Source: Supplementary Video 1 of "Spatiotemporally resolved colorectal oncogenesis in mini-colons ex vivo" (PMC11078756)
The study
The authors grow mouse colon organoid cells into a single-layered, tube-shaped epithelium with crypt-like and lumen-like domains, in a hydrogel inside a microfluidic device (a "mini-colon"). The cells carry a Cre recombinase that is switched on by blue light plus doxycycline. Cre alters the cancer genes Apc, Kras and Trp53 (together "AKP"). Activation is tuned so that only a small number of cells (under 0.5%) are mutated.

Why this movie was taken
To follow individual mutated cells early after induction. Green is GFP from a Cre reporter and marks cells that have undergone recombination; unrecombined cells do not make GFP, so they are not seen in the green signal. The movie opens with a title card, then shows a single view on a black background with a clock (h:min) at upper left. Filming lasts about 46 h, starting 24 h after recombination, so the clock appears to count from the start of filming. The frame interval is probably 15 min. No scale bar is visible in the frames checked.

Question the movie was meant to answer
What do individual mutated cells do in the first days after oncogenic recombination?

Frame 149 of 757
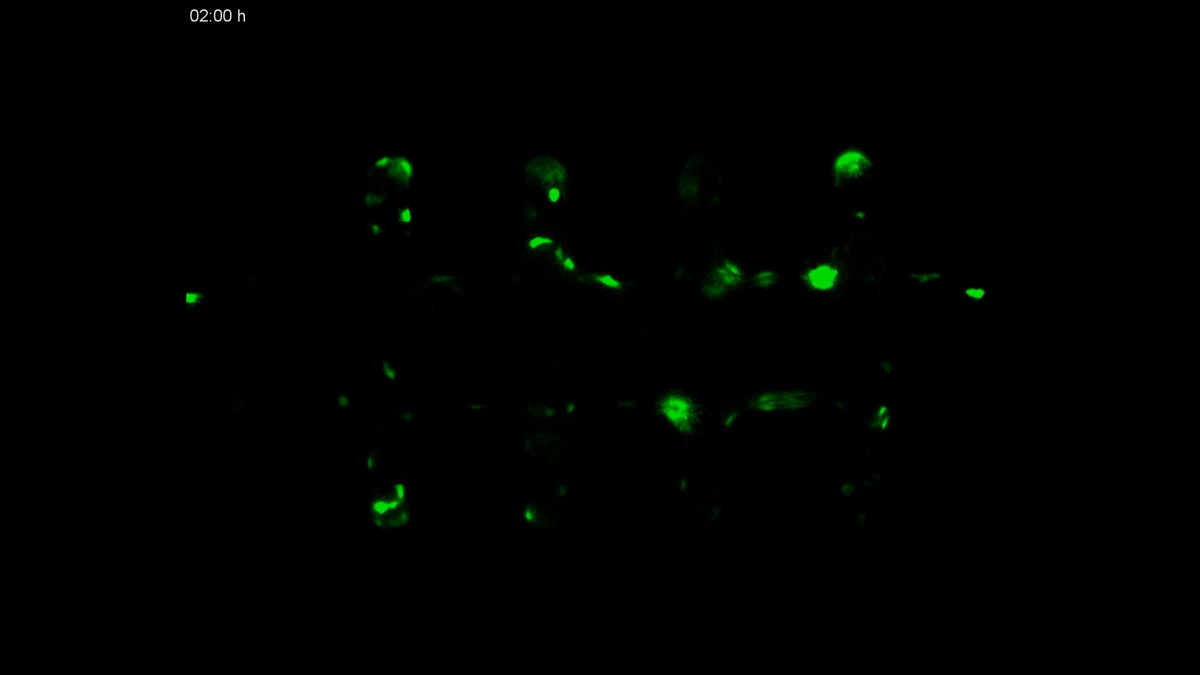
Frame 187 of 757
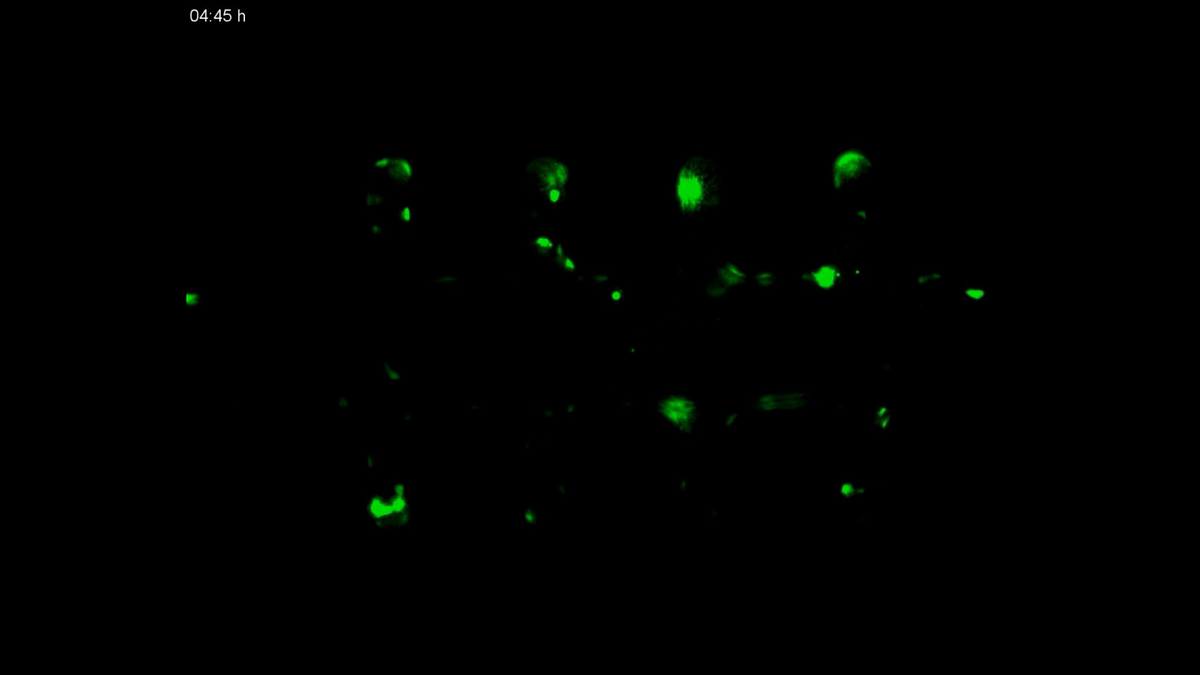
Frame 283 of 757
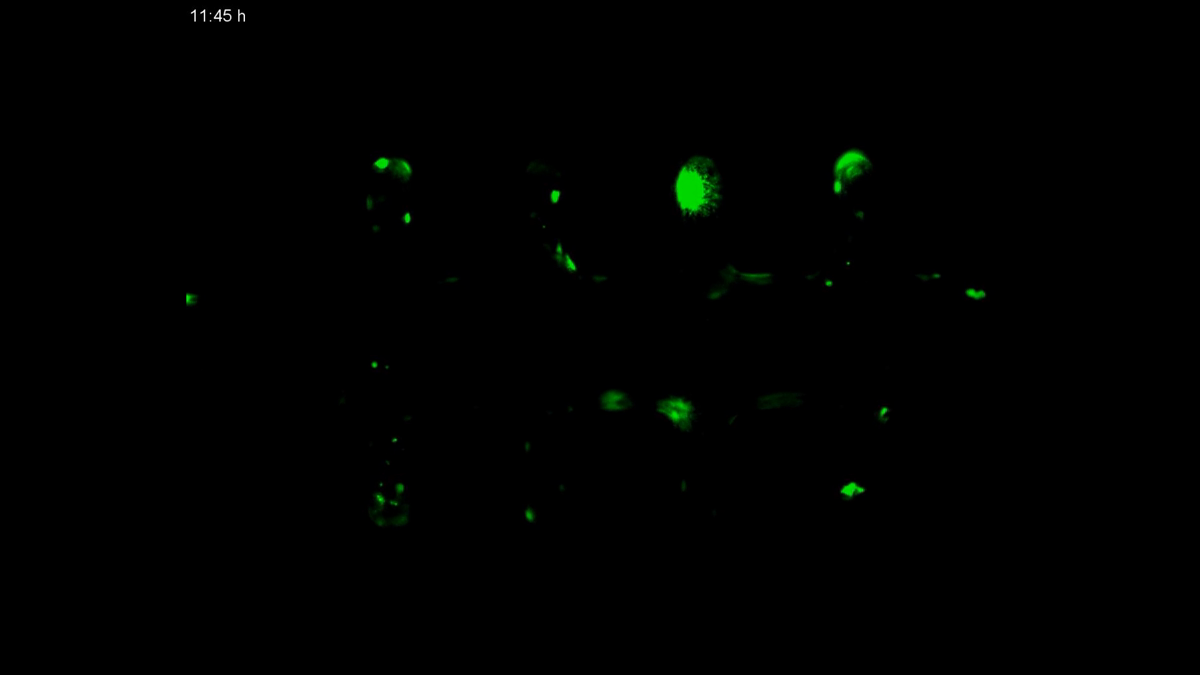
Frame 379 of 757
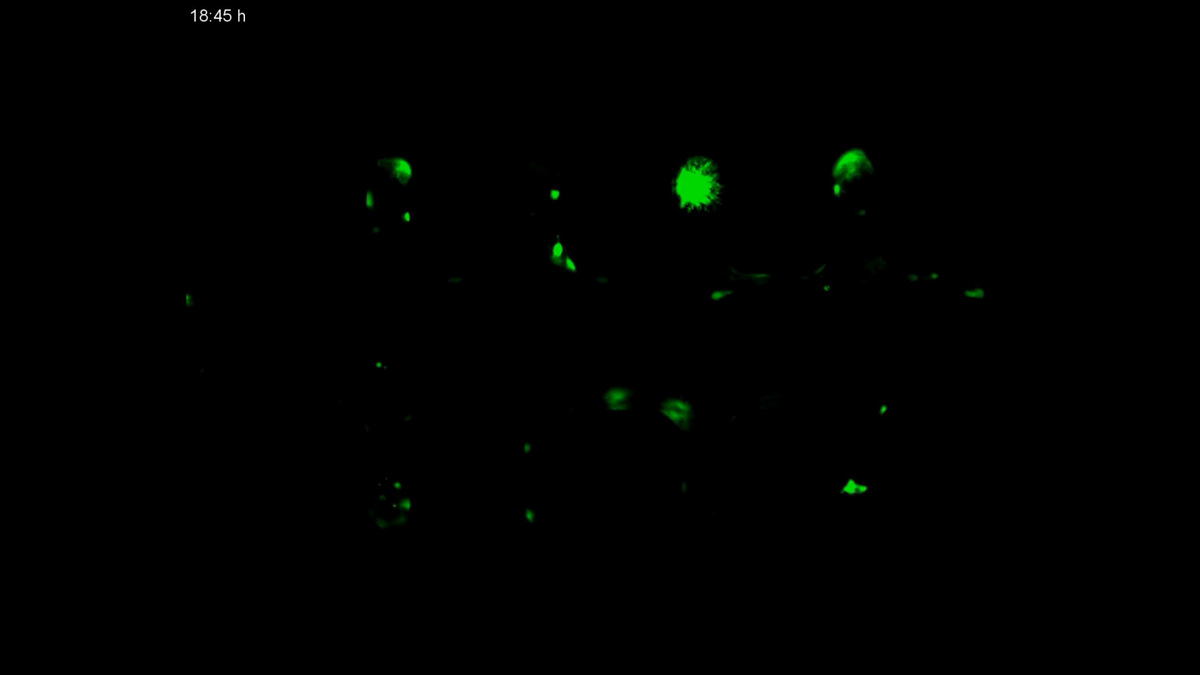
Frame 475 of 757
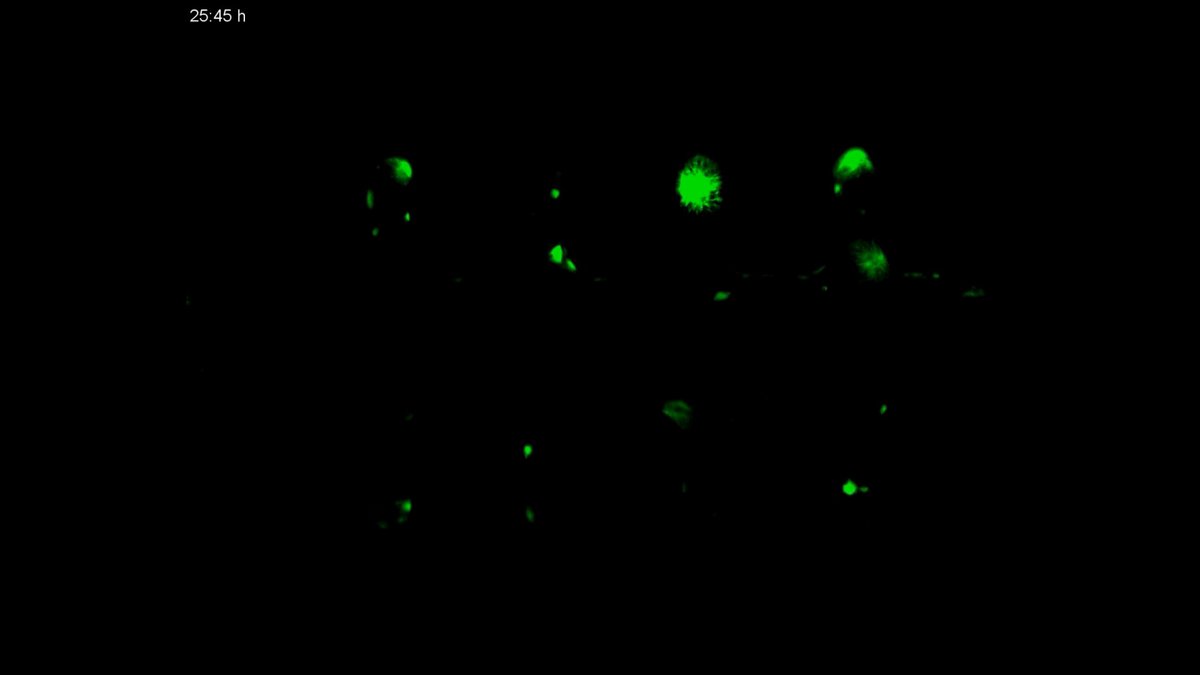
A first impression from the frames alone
New GFP-positive sites keep emerging up to about two days into filming; GFP excitation itself may be re-triggering the blue-light Cre. Seen: GFP sites emerge one after another instead of together, at about 02:30 h (round mass), 08:15 h (lower-wall patch), 18:30 h (pocket mouth), 32:30 h (side of the far pocket) and, faintly, near 39-41 h, while other sites dim. Background: Cre is activated by blue light plus doxycycline. Established: GFP is normally excited by blue light. Inference: if doxycycline or active Cre components remain, repeated imaging could recombine further cells inside the illuminated field, giving clones of different ages. Slow GFP accumulation in early recombinants, or movement into focus, could look the same. Clonal timing in this and similar movies depends on which is true.

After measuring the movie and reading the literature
Some mutant cells light up late during filming
In one mini-gut, a handful of spots switched on their green "mutated" marker many hours into filming, but the movie cannot say whether those cells mutated late (possibly because of the imaging light) or mutated on time and only showed it late.

The decisive tests cannot be run on this material: no imaged but uninduced control, no unimaged sibling, no z-stack, and a display that clips dim signal to zero. What follows is one mini-colon in one movie.

Mini-colon cells carrying a doxycycline- and blue-light-gated Cre turn green after Cre acts. The first reader saw green sites appear one after another and suggested that GFP excitation was switching Cre on. Of the five dated items, two are clean late onsets, one is probable and two are not new. The clearest, at the mouth of a pocket, is essentially zero from 5 to 18 h, then ramps smoothly to a plateau near 27 h at a fixed place. A small site in pocket 2 appears near 40 h. The lower-wall patch ramps from about 6 to 12 h and vanishes whole at 22 h, but had weak earlier signal. The round mass was already visible in the first usable frames, and the far-pocket side dimmed and recovered. Automatically, 5 of 31 onset events followed at least 5 h of zeros, and 3 of those lasted. Meanwhile visible sites fell from 57 to 26.

The cause is untested. Re-triggering is biochemically reasonable: in chick cells GAVPO-driven expression was sustained by pulses 20 min apart, and those authors avoided GFP monitoring because its laser affects GAVPO. This movie uses 15 min intervals. Against it, doxycycline was washed out after the light step, light alone gives almost no recombination, and onsets do not increase with exposure. I favour late or fluctuating reporter fluorescence in cells recombined by the original pulse (about 50%), over re-triggering (about 18%), focus or shape change (16%) and leak (12%). Two measurements go against my choice: the 13 h silence of the mouth site and its levelling off after only about 8 h.

The paper already plots gradual emergence: Extended Data Fig. 2d rises from about 2 to about 38 cells over 48 h, cited for division after quiescence. My count falls instead, but clipping and segmentation prevent comparison. The mouth and lower-wall sites have no visible green neighbour within 44 px; the companion and pocket-2 sites do, at 23 and 29 px. Extended Data Fig. 2c, captioned 36 h, looks by eye like the end of this movie, so absolute times are uncertain.

The other movies opened have no fluorescence. The hazard is already in print. What remains is a sensible control to ask for, not a finding.

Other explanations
1) Imaging light re-triggers Cre. About 18%; no direct test exists.
FOR: GAVPO drives Cre. In chick cells 20 min pulse intervals sustained GAVPO-driven expression and 60 min was near leak; those authors avoided GFP monitoring because its laser affects GAVPO. Intervals here are 15 min.
AGAINST: doxycycline washed out, about 21 h before filming if done at once and the title is right (inference). Light without doxycycline gives almost no recombination. Onset events do not rise with exposure. Excitation dose unknown.

2) Light-independent late recombination. About 12%.
FOR: small non-zero doxycycline-only signal; about 8.5% off-target recombination under the photomask (text).
AGAINST: no GFP in non-induced mini-colons at days 6-12.

3) Entry into focus, shape change or optical effects. About 16%.
FOR: patches look en face or blurred; lower-wall patch lost in one step; no z-stack; the mouth patch's rms radius grows from 10.3 to 12.2 px, so its shape is not perfectly constant.
AGAINST: its centroid stays within about 2-3 px and one spatial pattern explains 97.3% of variance over 17-40 h; the ramp takes about 8 h.

4) Division or spread of existing clones. About 4% for the mouth and lower-wall sites (nearest visible site 44 and 48 px away), but open for the companion (23 px) and the pocket-2 site (29 px). Below-floor parents cannot be excluded.

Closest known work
Nearest: PMC8252662 (opened). Same GAVPO factor; says the laser used to observe GFP affects GAVPO activation, so GFP was not monitored afterwards; 20 min interval sustains expression, 60 min near leak; reporter seen in 1-2 h. Differs: chick limb cells, 405 nm pulses, mCherry output, no Cre, no doxycycline gate. The hazard is therefore in print; what is left is only the untested question of whether it happened in this mini-colon.

PMC11078756 (source, opened): plots gradual emergence (ED Fig. 2d); does not raise imaging light.

PMC9616875 (opened): doxycycline- and light-gated Cre with background recombination under doxycycline without light. Differs: violet-light cleavage, not GAVPO.

PMC10253389 (opened): GAVPO with dark background. Differs: direct EGFP output in HEK cells.

PMC7997657 and PMC7195411 (other light-activated Cre tools): abstracts only.

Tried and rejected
Drift or clock errors: rejected.
A global gain rise: rejected, since total signal and site count fall.
The reader's full list as new: 2 of 5 had earlier signal.
Onset rate rising with exposure: not seen, but small numbers and early debris.
Onsets near (377,364) and (394,443) at 7-8 h: near the fragmenting cluster, not counted as new cells.
A debris-direction check of playback was inconclusive: mean fragment distance rose from 33 to 52 px and then fell, because fixed bright objects were included. Nothing above relies on it.
Imaged versus unimaged tissue, or a fluorescent control movie: not available.
Recounting ED Fig. 2d from this clipped movie: not reliable.

